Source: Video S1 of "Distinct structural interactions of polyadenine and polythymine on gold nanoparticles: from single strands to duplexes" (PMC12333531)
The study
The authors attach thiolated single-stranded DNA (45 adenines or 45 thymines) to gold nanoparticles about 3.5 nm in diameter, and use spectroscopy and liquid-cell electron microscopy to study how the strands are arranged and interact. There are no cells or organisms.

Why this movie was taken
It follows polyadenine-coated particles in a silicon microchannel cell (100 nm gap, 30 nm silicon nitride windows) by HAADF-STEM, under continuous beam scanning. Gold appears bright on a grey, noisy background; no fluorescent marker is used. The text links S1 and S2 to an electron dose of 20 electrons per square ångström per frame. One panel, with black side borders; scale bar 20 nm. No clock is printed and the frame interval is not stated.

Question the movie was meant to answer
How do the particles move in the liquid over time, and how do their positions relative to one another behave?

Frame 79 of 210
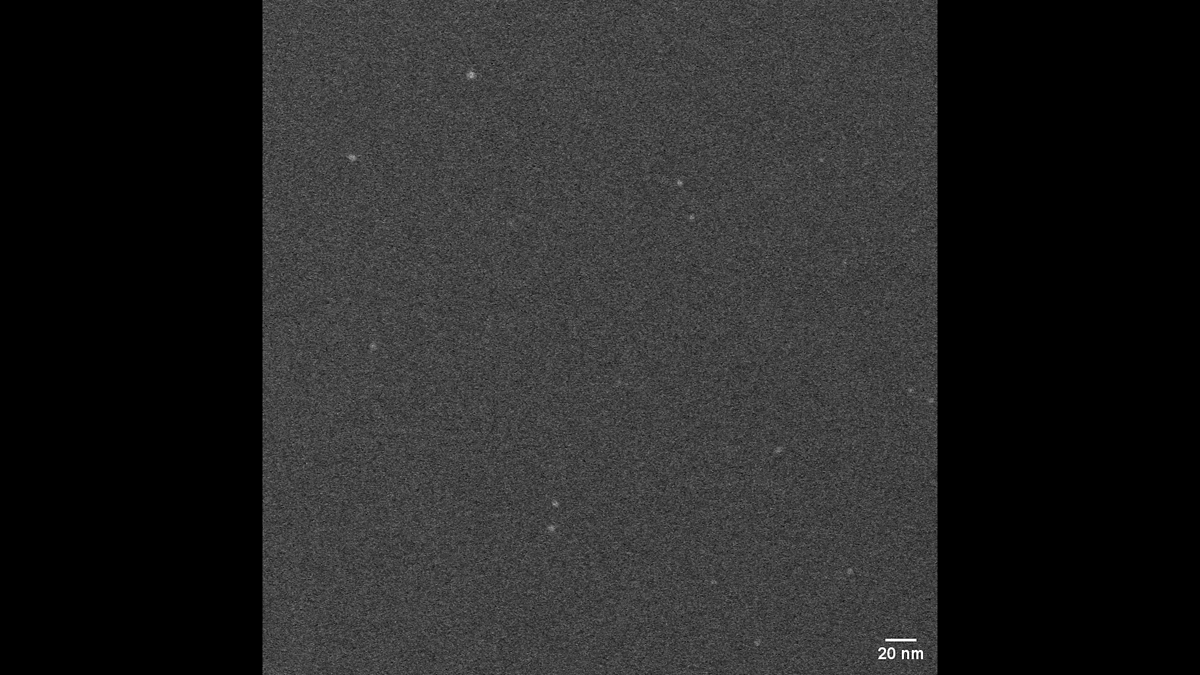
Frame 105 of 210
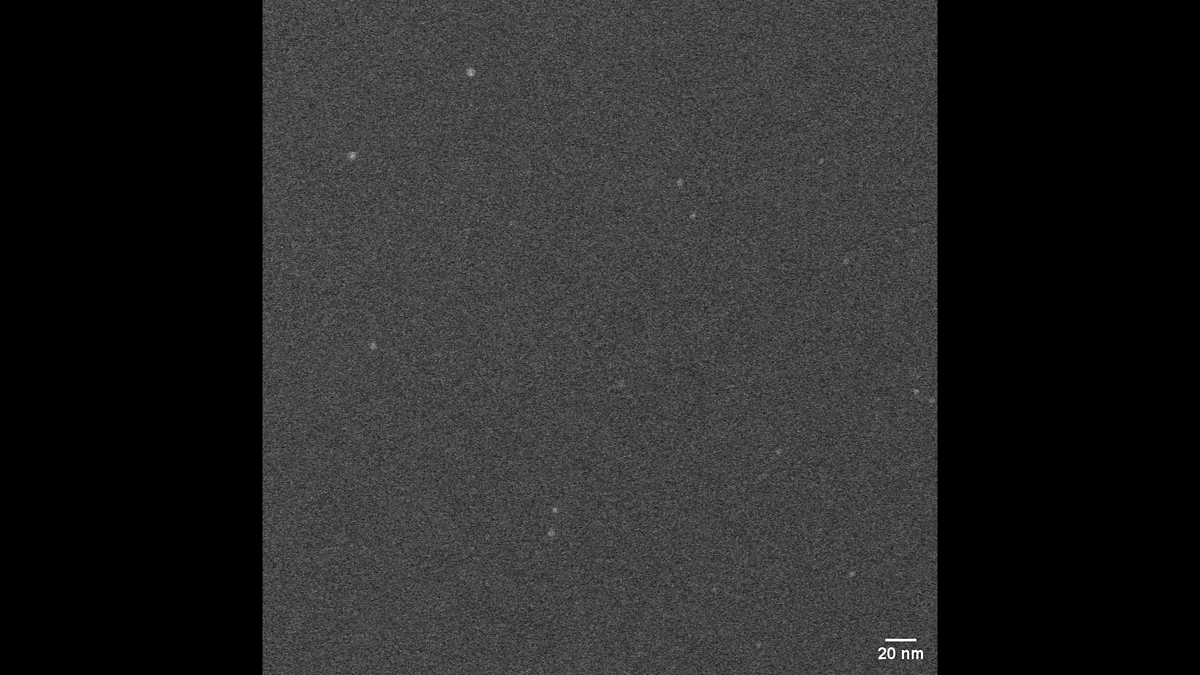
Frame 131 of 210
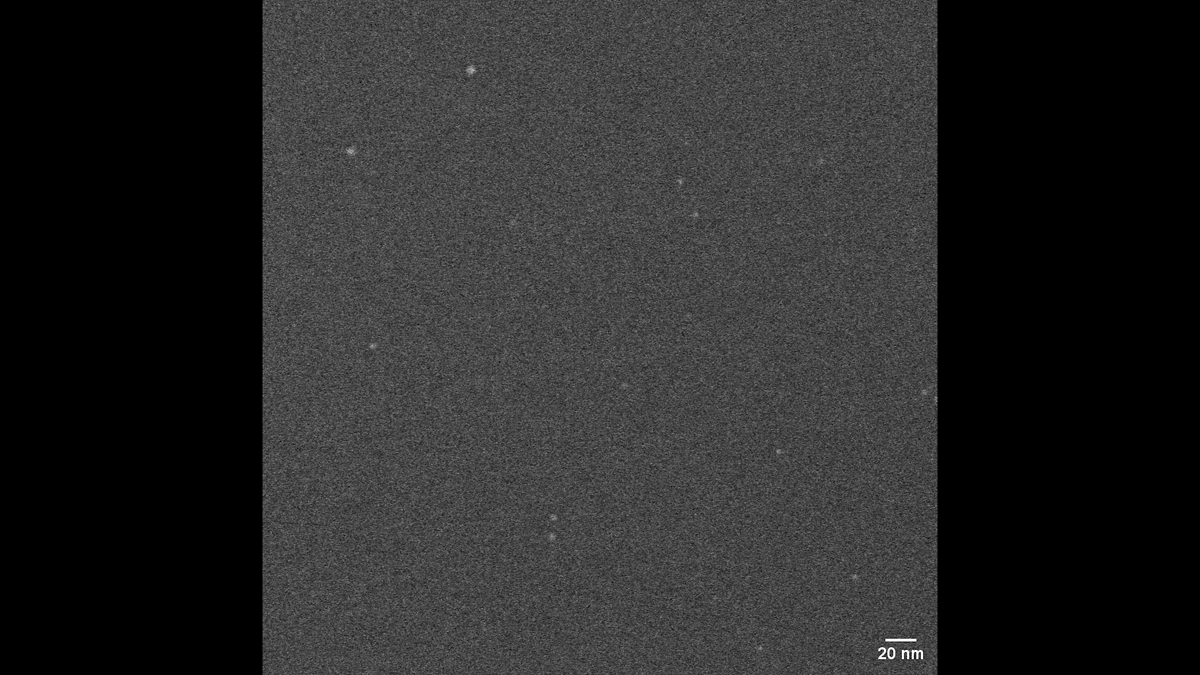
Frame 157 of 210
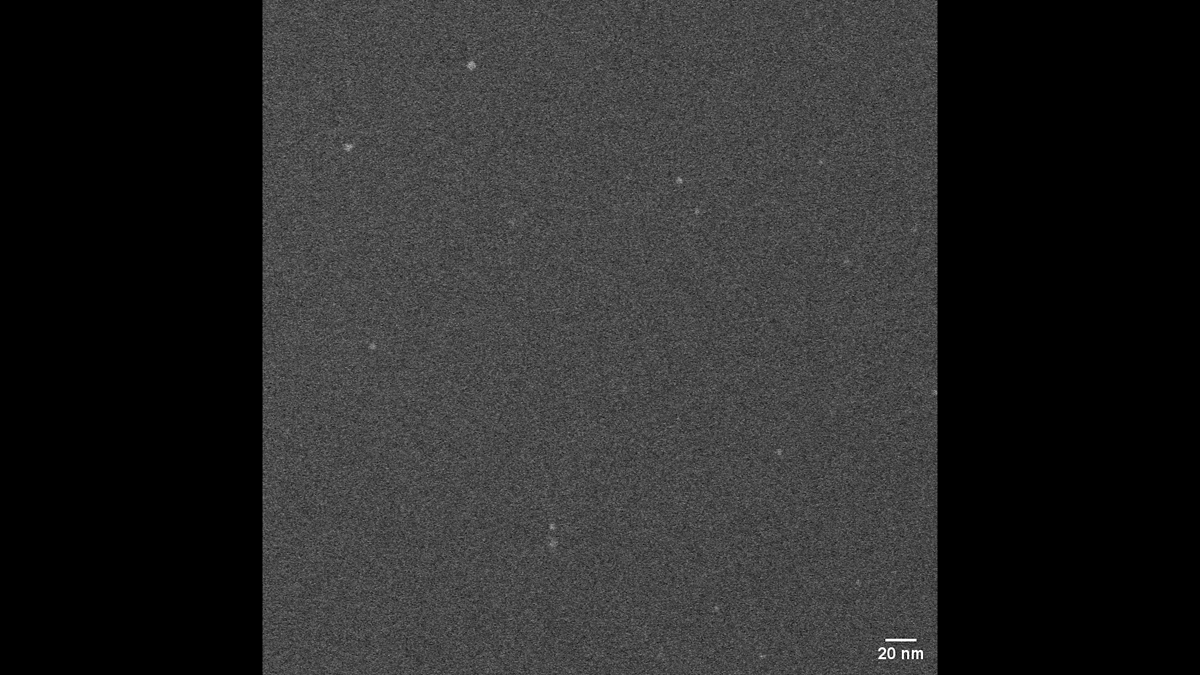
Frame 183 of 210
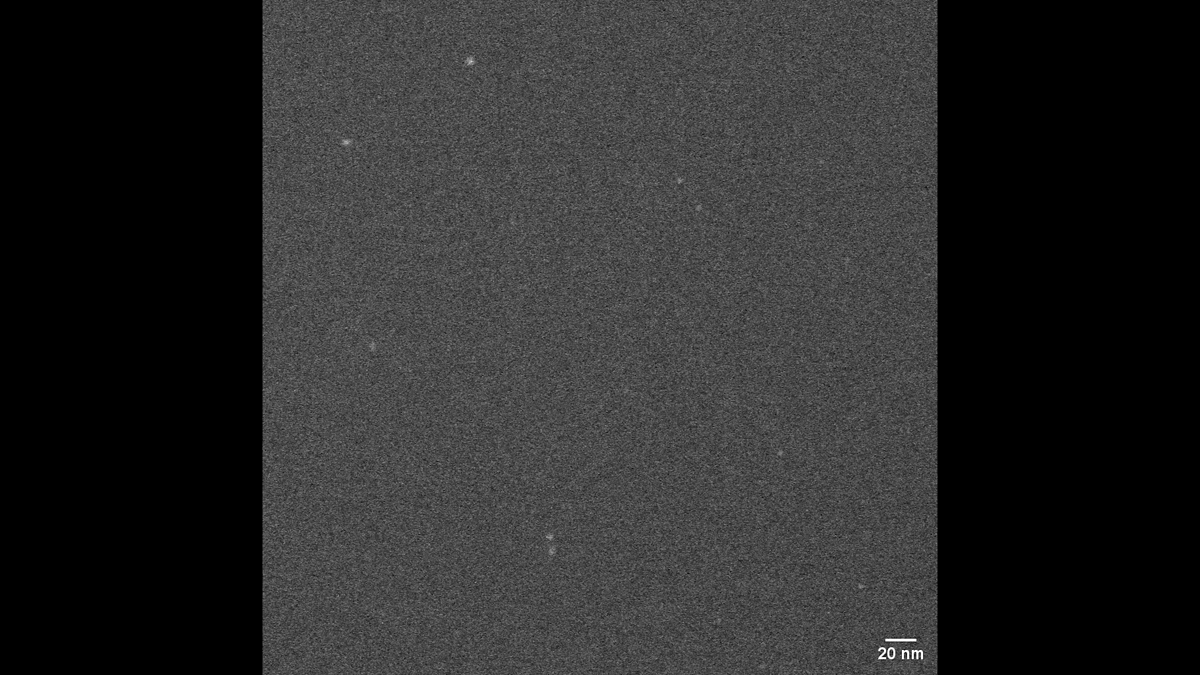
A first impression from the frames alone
Fast and slow speed classes are matched across more than 100 nm, so the pair closes the way two sheared layers would. Seen, read from the contact sheets to about 1 nm: from frame 79 to 191 the trailing core of the close pair moves roughly 24 nm downward and the faint core over 100 nm away moves nearly the same (about 25-27 nm). The leading core of the pair moves about 16-17 nm, and so does the core ahead of the faint one. The vertical offset between the two fast cores, and between the two slow cores, hardly changes, while each fast core gains on its slow neighbour. The notes report that both couples close by a similar amount, but not that speeds match across couples. Inference: cores may belong to discrete mobility classes, set by depth in a shearing film, by which window they touch, or by number of strand contacts. The approach of the polyadenine pair would then follow from class membership and need no attraction. Four cores are few, so the match could be chance.

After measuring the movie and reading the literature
Two distant particle couples only roughly match speeds
Two pairs of gold particles more than 100 nm apart drift downward at roughly similar fast and slow speeds, but precise tracking shows that the match is loose and changes with time, so two shared speed classes or sliding layers are not supported.

Not tested, and not testable with these files: core depth, liquid thickness and a beam-off control. The cause of the motion is therefore inference throughout.

The reader noticed that a close pair of polyadenine-coated gold cores and a faint couple over 100 nm away seem to share one fast and one slow speed. Four cores in one movie carry this claim. The rough picture holds: between frames 79 and 191 the trailing cores move down 24.7 and 29.0 nm, the leading cores 17.1 and 18.3 nm. Each trailing core gains on its neighbour; over the movie the pair closes from 19.2 to 8.6 nm and the faint couple from 50.2 to 42.4 nm. Four choices of reference cores give the same result.

The stronger claim is not supported. The offset between the slow cores stays within 2 nm, but the faint fast core outruns its counterpart by 3 nm in the window and 6 nm by the end, against a fit error of 0.1. The slow faint core moves at 0.32 of its partner's speed early and 0.80 late. Nine of 17 cores move, by 6 to 24 nm and in several directions; eight stay within about 2 nm. Statistics do not favour classes, but nine cores are few, and the widest gap among the movers does lie between the reader's fast and slow cores, so classes are unproven rather than excluded. Pairings this close arise in a third of random draws if picked afterwards, in 2-6% if named beforehand.

The approach does not require long-range attraction: closing shows no acceleration, both partners move the same way, and the faint couple closes too. In the polythymine movie one pair also goes from 30.8 to about 10 nm, then travels at 9-10 nm. A polyadenine-specific pull is thus unnecessary, though not disproved. In the second polyadenine movie, apparently the same field later, the pair rotates at mostly 7-9 nm and then drops to about 3 nm: something short-ranged may act at the end, and layers sliding past each other would not do this.

Motion starts near the time the background brightens, but step-by-step correlation is only 0.37-0.68, so a common beam-started driver remains a guess.

The paper plots apparently these tracks (Fig. 3a) and calls low-dose dimers stable units; it does not compare speeds across couples in Figs 2, 3, 5, S6 or S7. Uneven, window-limited gold motion, with some cores drawing together and some apart, is known (PMC3502471). What is left is an ordinary case, plus a pair that is less stable than stated.

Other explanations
(1) Two sheared layers or a few mobility classes. FOR: P2-R2 offset within 2 nm; widest speed gap falls between the reader's fast and slow cores. AGAINST: R1 outruns P1, ratios R2/R1 and R2/P2 change more than or about two-fold, five movers with other speeds or directions. Spot width gives no depth class for R1/R2; P1/P2 shared a fitted width, so untested there. About 8%. A simple moving/nearly fixed split (9 and 8 of 17) is not excluded, but puts all four cores in one group.
(2) Smooth in-plane flow or film deformation alone. FOR: most vertical variance. AGAINST: P1 and P2, 16 nm apart, differ by 6 nm; leave-one-out residuals 3-11 nm for the four cores. About 15%.
(3) Attraction or strand shortening driving the close pair's approach. FOR: in the second movie the pair rotates at mostly 7-9 nm and then drops to about 3 nm, a late fast step of the sort the reader listed as refuting. AGAINST here: no acceleration, both partners move the same way, faint couple also closes; a polyT pair closes too and then stays at 9-10 nm, so neither approach nor hold is particular to polyA. About 10%; a weak pull is not excluded.
(4) Drift, scan distortion or tracking error. Nearby cores stay put and results survive four reference sets. About 2%.

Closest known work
Nearest opened: PMC3502471: about 5 nm gold in a nitride wet cell; of eight labelled dots two move apart and two together, slowing is attributed to the window, clusters fuse. Same: uneven, window-limited motion with changing distances. Differs: no DNA, no shared onset, no comparison of couples. PMC12333531 (opened, source): plots apparently the same tracks, no cross-couple analysis. PMC13235647 (opened in part): PEG-gold rods, uneven binding sites on nitride set mobility; diffusion rather than directed drift. PMC8023318 (opened in part): irradiated, confined cells alter object motion; no paired speeds. PMC6399153 (opened in part): cores stuck to nitride do not translate. PMC11656691 (abstract only): beam-driven attraction and repulsion of gold. LEFT AS NEW: only a loose speed resemblance of two couples in one movie, and the measured closing of a pair described as stable; neither establishes a new phenomenon.

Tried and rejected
Fixed velocity ratios: rejected for R2/R1 (chi2/dof 24.8) and R2/P2 (9.0), poor for the rest (3.5-4.3); block errors assumed. Position fields: partial only. Gaussian mixtures on nine speeds: no classes favoured, low power. Background as driver: trend correlation high, step correlation weak. Spot width as depth marker: uninformative. Single-peak tracking merged the pair too early in the second movie; replaced by two-peak fits and strips, where images 36-48 are blurred and unreliable. The core taken as R1 there moves from 135 to 164 px from the pair vertically between images 24 and 144, identity inferred, so not counted. Could not be run: depth, focal series, thickness, beam-off control. Corrected from my first version: the couples are over 100 nm apart (I had quoted only the vertical offset), and 'continuous spread' is narrowed to 'uneven, no classes demonstrated'.

